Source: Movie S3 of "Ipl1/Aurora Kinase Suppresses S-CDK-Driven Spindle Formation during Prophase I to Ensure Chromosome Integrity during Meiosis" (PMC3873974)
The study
The authors ask how budding yeast cells in meiosis coordinate spindle formation with prophase I, the long stage when chromosomes recombine. They compare cells with normal Ipl1 to cells depleted of Ipl1, using live imaging and fixed cells.

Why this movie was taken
It shows diploid SK1 yeast lacking NDT80 (ndt80Δ), a gene needed to leave prophase I, so the cells are arrested there. Ipl1 is not depleted; this is the comparison for a matching movie of ndt80Δ cells depleted of Ipl1. Tub1-GFP marks tubulin (microtubules) and H2B-mCherry marks nuclear DNA. Cells were kept at 30°C in a microfluidic chamber; live images are maximum intensity projections. Judging from the merge colours, top left is H2B-mCherry, top right is Tub1-GFP, and bottom right is the merge (DNA magenta, tubulin green); bottom left is empty. Scale bar 5 µm. There are 19 frames; no clock is printed and the interval is not given. The related figure describes four hours of imaging, but whether this file covers all of it is unsure.

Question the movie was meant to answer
How do microtubules and nuclear DNA look and behave over time in ndt80Δ cells with normal Ipl1?

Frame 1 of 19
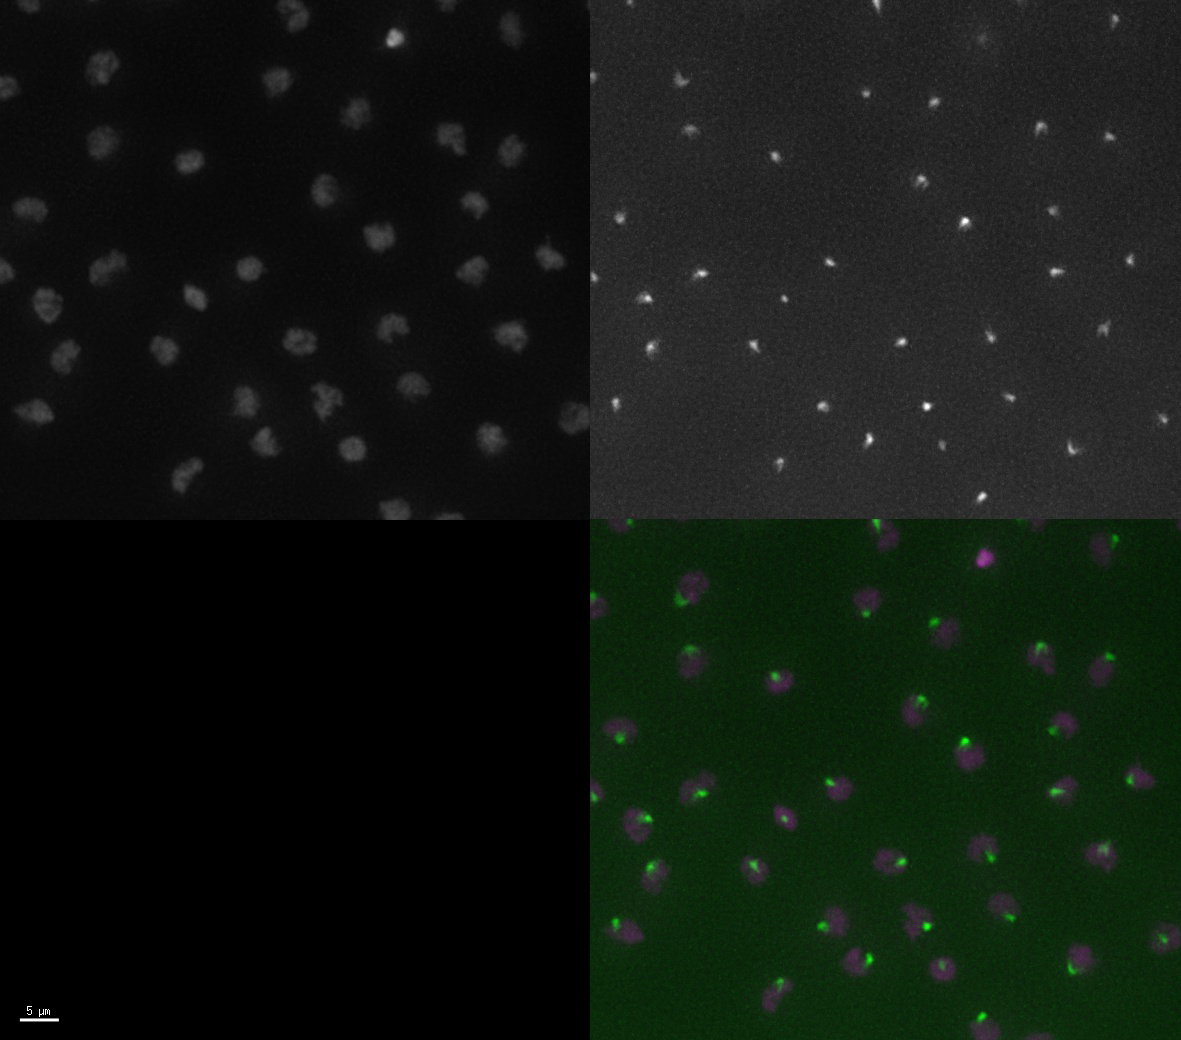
These yeast cells are held in prophase I, when homologous chromosomes pair and recombine inside an intact nuclear envelope. Microtubules grow from the spindle pole bodies, which are embedded in that envelope. In other work, the poles duplicate around premeiotic S phase but stay side by side through prophase; the transcription factor Ndt80 then switches on M-phase cyclins and the polo kinase Cdc5, and the poles separate to build a bipolar spindle. Without NDT80 that step is blocked, so this strain tests whether cells with normal Ipl1 can keep their microtubules in a prophase arrangement throughout a long arrest. The matching depletion asks what Ipl1 contributes.

At the start, nearly every nucleus carries a single compact Tub1-GFP focus at or over the edge of its DNA, some with short arms splaying outward, as expected of one microtubule-organizing site. No clear bipolar spindle spans a nucleus, though two adjacent poles could not be resolved within a focus. H2B-mCherry forms one undivided mass per cell, often lobed, notched or faintly thread-like, which fits compacted pachytene chromosomes, probably in nuclei deformed by telomere-led movements. One cell differs: its DNA is small and intensely bright and its tubulin faint and diffuse, so it is probably dying.

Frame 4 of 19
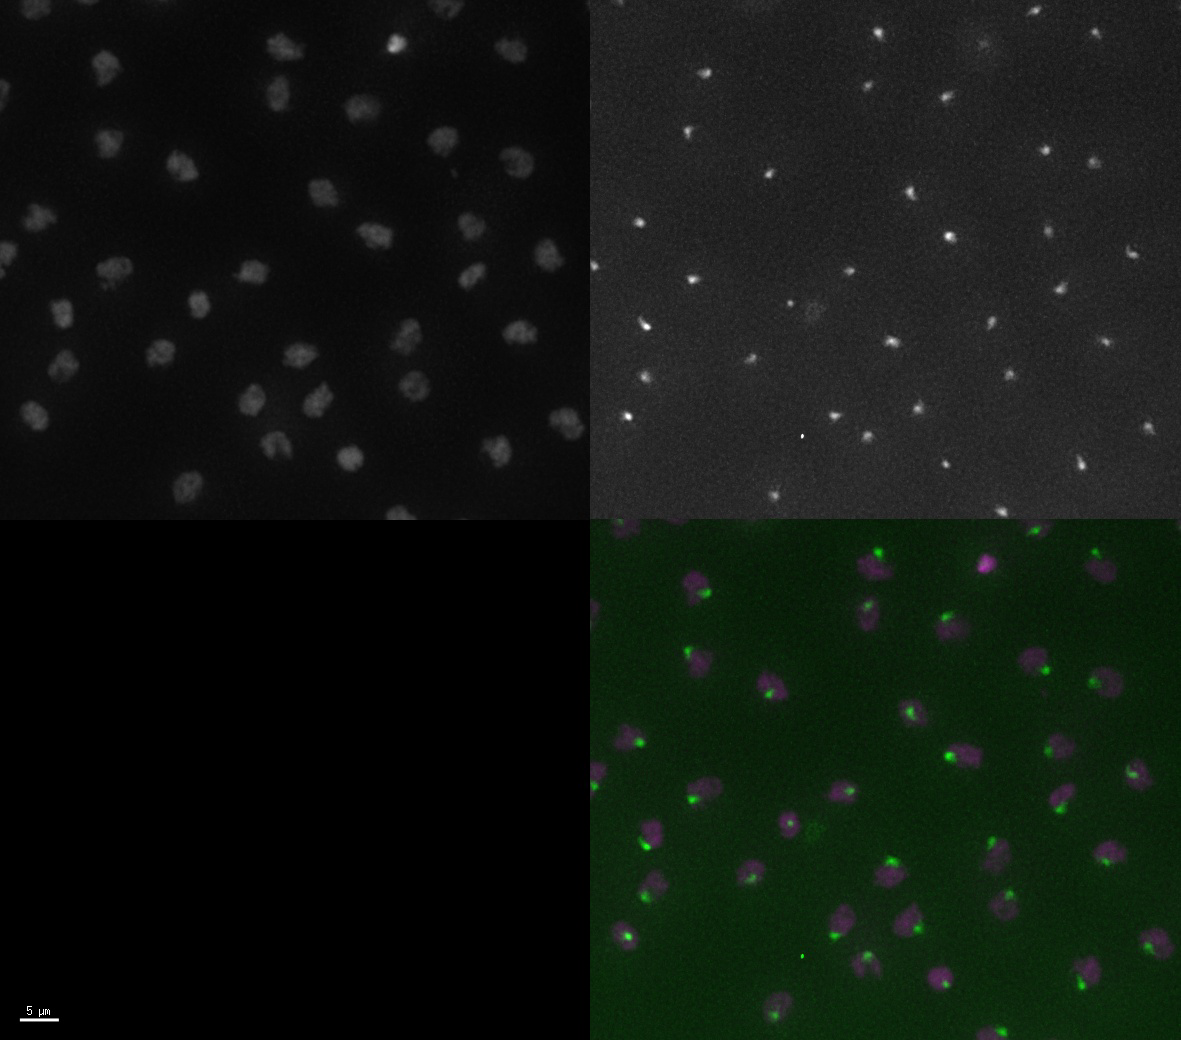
The cells stay in prophase while their nuclei keep moving. Each traceable living cell still has one compact Tub1-GFP focus beside one main H2B mass, and none forms a lasting bipolar spindle. The focus changes sides: in one cell it goes from one edge of the DNA to the opposite edge and back within three frames. The nucleus is probably rolling, carrying its embedded poles with it, though poles sliding in the envelope would look similar in projection.

The DNA masses also reshape from frame to frame, becoming stretched, notched or crescent-shaped. At frame 4 one nucleus has a small, faint H2B piece lying clear of its main mass, on the side where its focus sits. In other work, telomeres coupled through the envelope to actin cables deform the nucleus and can draw out a single orphan chromosome (PMC8656277), so that probably drives this motion; no spindle appears that could have separated the piece. The dying cell's bright DNA scarcely changes, suggesting the movement requires living cells.

Short microtubule arms splay and retract without a trend, consistent with dynamic turnover. The new pinpoint Tub1-GFP spot away from any DNA is probably a camera artefact.

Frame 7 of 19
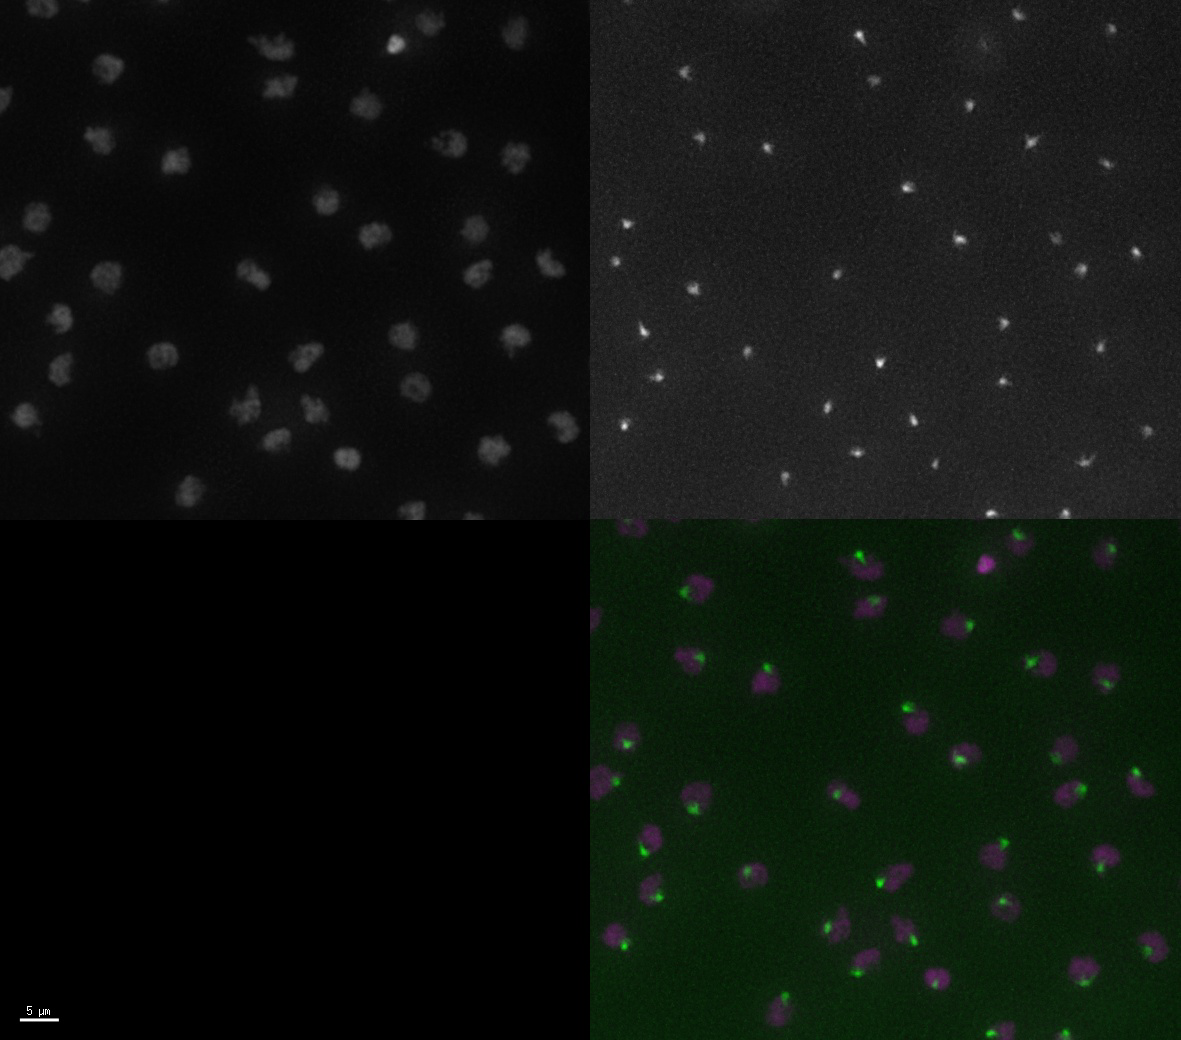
The surviving cells hold the prophase arrangement, each with one Tub1-GFP focus beside one main H2B mass, and no bipolar spindle forms. Foci keep changing sides: the typical focus turns by nearly 80° around its DNA from one frame to the next, and in one cell it swaps edges at every frame. Random placement would give about 90°, so these are probably successive snapshots of faster motion, and speed can't be read from them. Some foci now look three-pronged, consistent with several short microtubule bundles radiating from unseparated poles.

The nuclei also extrude chromatin. The nucleus with the outlying H2B piece has a protrusion on that side, next to its focus, at frame 5, a separate piece again at frame 6, and patches extending from another side at frame 7. Repeated detachment and return fits the actin-driven drawing-out of single chromosomes from the pachytene mass better than permanent loss of DNA.

A second cell apparently dies. Its nucleus, small and brighter than most from the start, brightens and compacts at frame 5 as its focus disappears; its DNA is nearly gone by frame 6. Lysis or loss from the chamber could explain that, but not a meiotic division, since no spindle or separating DNA appears.

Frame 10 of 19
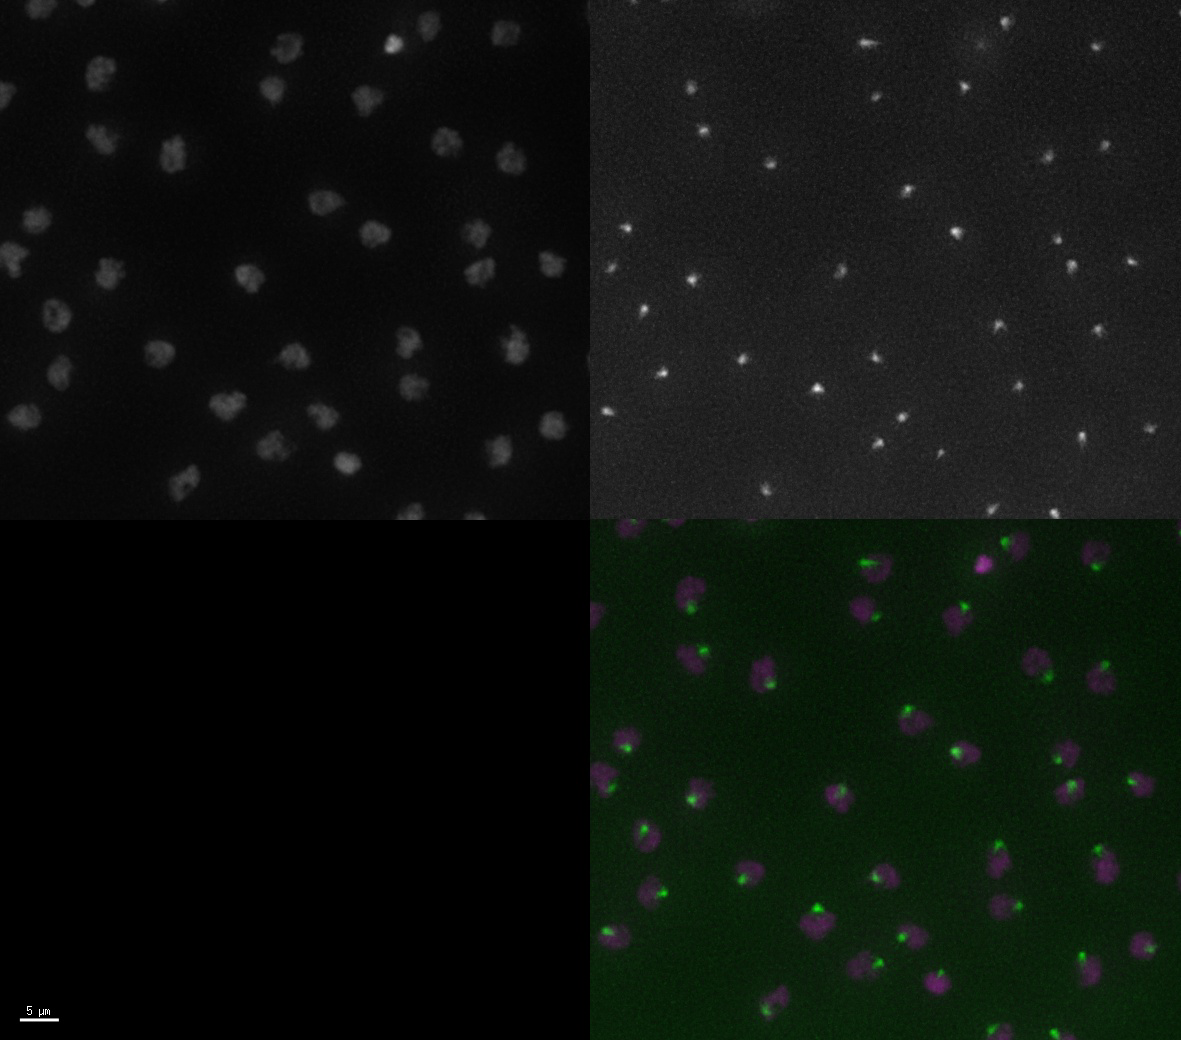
The arrest holds through mid-movie: each traceable living cell keeps one H2B mass and one Tub1-GFP focus, with no sustained pole separation and no further deaths. One focus lengthens into a bar about 2.4 µm long at frame 10, lying along and beyond the DNA edge. It could be a bundle of cytoplasmic microtubules or a short spindle seen side-on, but one frame can't decide.

Nuclear deformation is reversible. One nucleus with a chromatin protrusion is drawn out at frame 8 to about twice as long as wide, shortens at frame 9 and is nearly round by frame 10, while its focus shifts to another side and then to the top edge. Release of pulled chromosomes and elastic recoil probably explain this, since anaphase stretching should leave two masses.

One small nucleus behaves differently: its H2B is smoother and brighter and it stays round, with hardly any deformation. Its focus is fairly weak, though no weaker than in several other living cells, and still changes sides of the DNA. Its nucleus therefore can still turn, or its poles move in the envelope, while telomere-driven pulling is probably weaker; the cell may be unhealthy or at another stage.

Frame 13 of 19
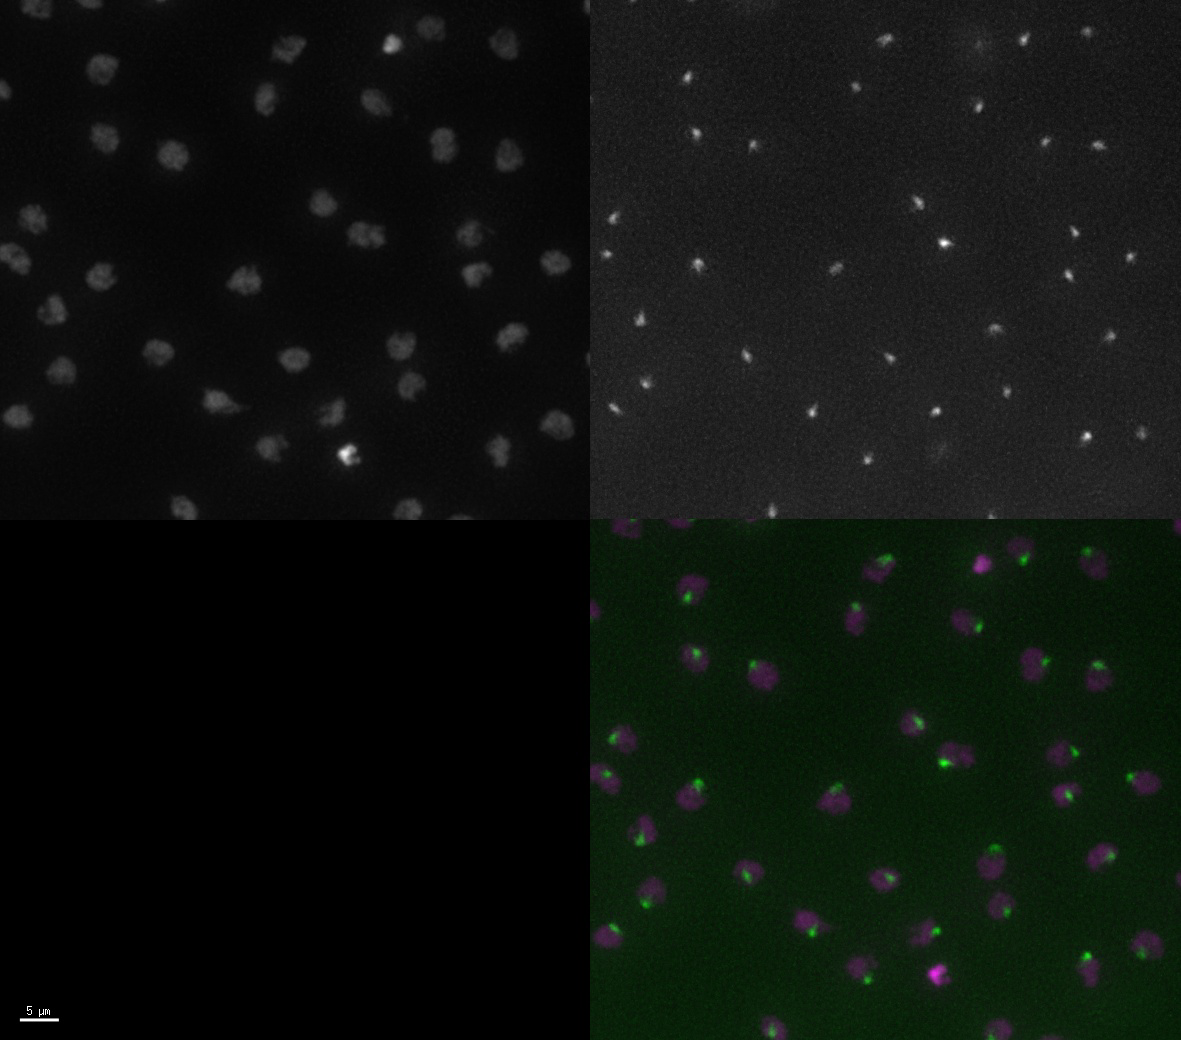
The arrest holds in the living cells, while the smooth-nucleus cell noted earlier apparently dies. Its chromatin abruptly collapses at frame 12 into an intensely bright crescent with a tail, covering less than half its former area, while its Tub1-GFP focus is still as bright as before; by frame 13 the DNA is a compact clump and only faint, diffuse tubulin is left. Chromatin collapse thus precedes visible microtubule loss here, and the smooth, round, bright nucleus was probably an early sign of ill health. Its total H2B-mCherry signal also nearly doubles, more than packing alone should give, so the fluorophore's surroundings probably changed too. No spindle accompanies the condensation, so this is not entry into division.

The bar from frame 10 opens into a V at frame 11, becomes a dimmer slanted line about 2.6 µm long across the DNA at frame 12, and shortens by frame 13. The V, with two arms meeting at one point, fits dynamic microtubules from unseparated poles; the line alone could pass for a short spindle, but it does not last.

Elsewhere, telomere pulling probably still deforms nuclei: one becomes triangular, then rounds up, one extends a long tail directly away from its focus at frame 12, and another tapers at frame 13. A two-lobed nucleus keeps its single focus at one edge, with no spindle between the lobes, so it is not segregating chromosomes.

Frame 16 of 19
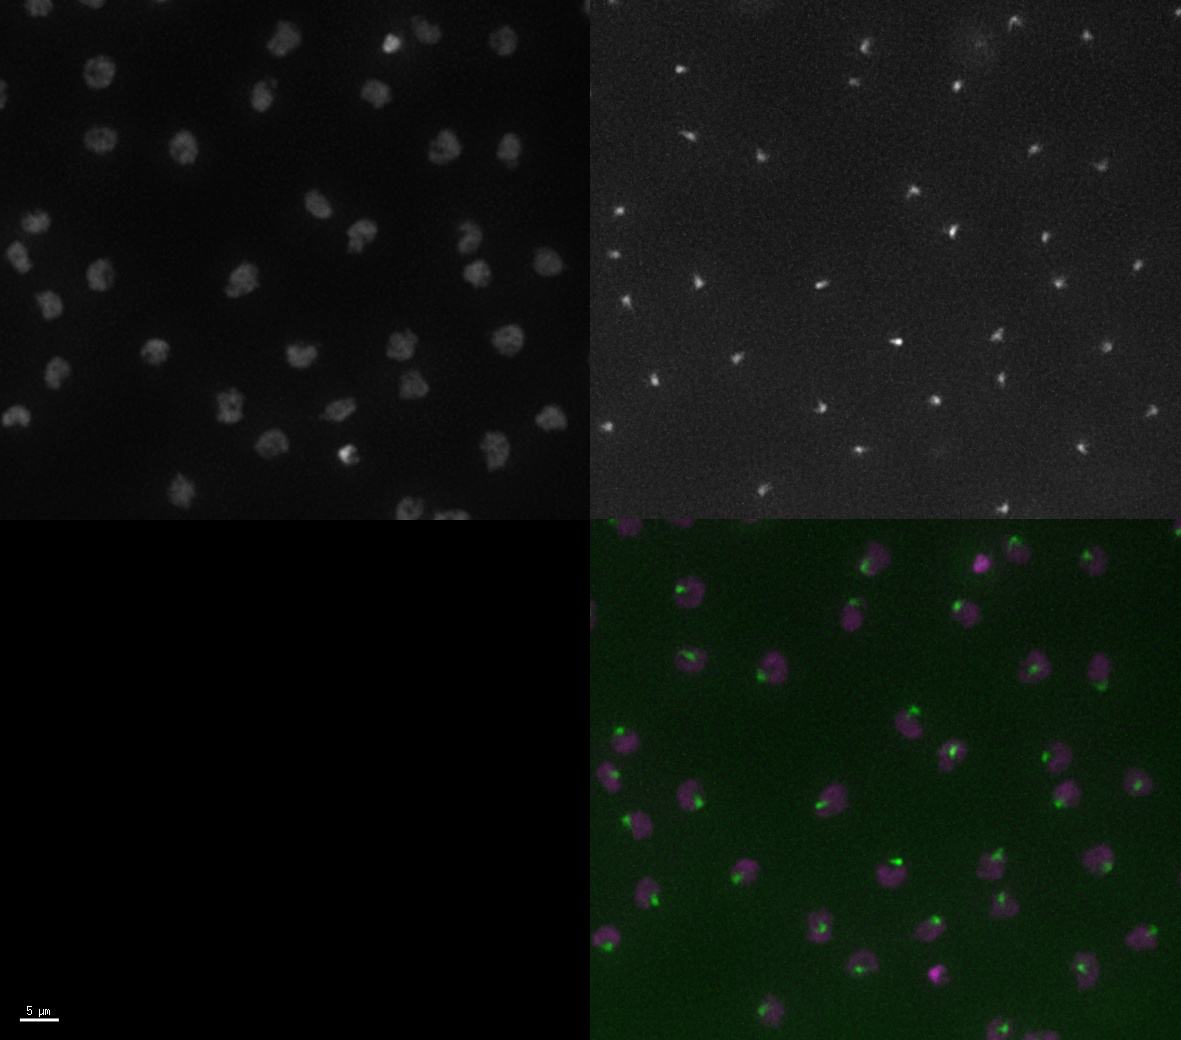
The arrest persists in the living cells: each traceable nucleus still has one main H2B mass and one Tub1-GFP focus, with no pole separation or sustained spindle. Cytoplasmic microtubules probably grow and shrink from unseparated poles: one focus projects beyond its DNA at frame 14, lies as a short bar over the edge at frame 15 and is compact by frame 16. Another focus brightens from frame 13 to 16 without lengthening, regaining the brightness it had early in the movie, so it may again hold more or tighter-bundled polymer, though orientation could contribute.

Chromatin deformation remains reversible. The tailed nucleus stretches into a two-lobed bar at frame 14, has a small outlying H2B piece at frame 15, and is compact again by frame 16. The earlier two-lobed nucleus also becomes one compact mass as its focus changes sides. This supports transient telomere pulling over segregation.

In the recently dead cell, DNA stays condensed and motionless, but its total H2B-mCherry signal falls by about 40% from frame 13 to 16 while residual diffuse tubulin fades. The cell that was dead from the start keeps its signal, so bleaching is not the cause; both proteins are probably leaking out or being degraded.

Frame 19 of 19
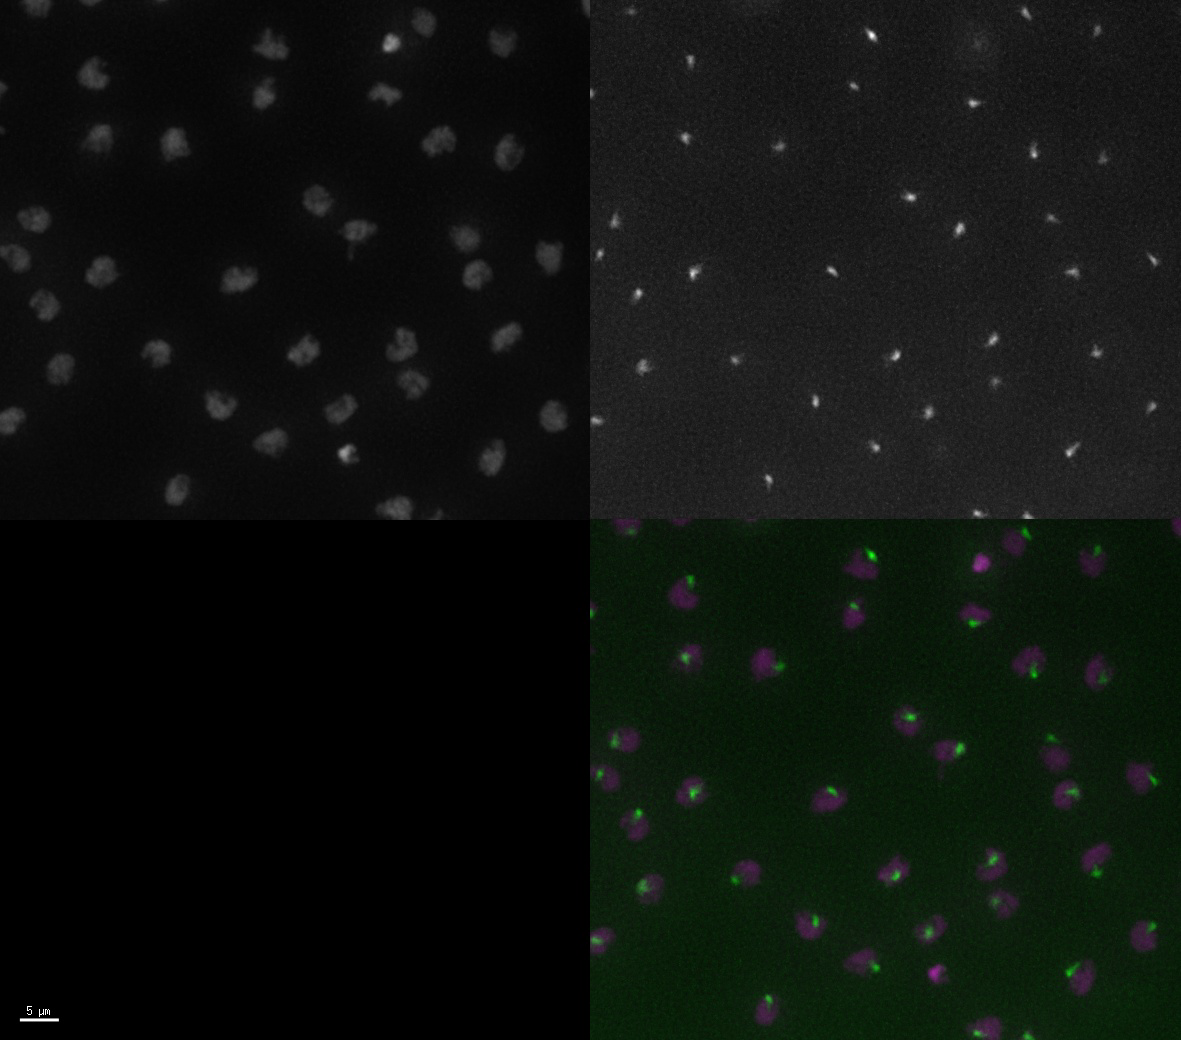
The arrest holds to the last frame: each traceable living nucleus keeps one main H2B mass and one Tub1-GFP focus, with no sustained spindle or new deaths. The focus that brightened up to frame 16 dims again at frame 17, while the one that was a bar at frame 10 is bright again at frame 19, as it was early on. A third lies as a tapered rod of about 2 µm across its DNA at frame 18 and sits at the edge by frame 19, when a fourth is drawn out to about 2.4 µm beside its DNA. Polymer content and bundle orientation therefore probably fluctuate around a steady arrangement, with no trend toward spindle assembly.

One nucleus extends a thin chromatin tail at frame 19, more than a right angle around the DNA from its focus. Microtubules from that focus are unlikely to be pulling it, which fits actin-driven telomere pulling, though actin is not labelled. Foci still change sides, and one lies just clear of its DNA, perhaps over an H2B-poor region such as the nucleolus.

So with normal Ipl1, microtubule arrays stay dynamic and nuclei mobile without visible pole separation. In other work, ndt80Δ cells depleted of Ipl1 can separate their poles during prophase I (PMC5487077), so Ipl1 probably helps hold this state.

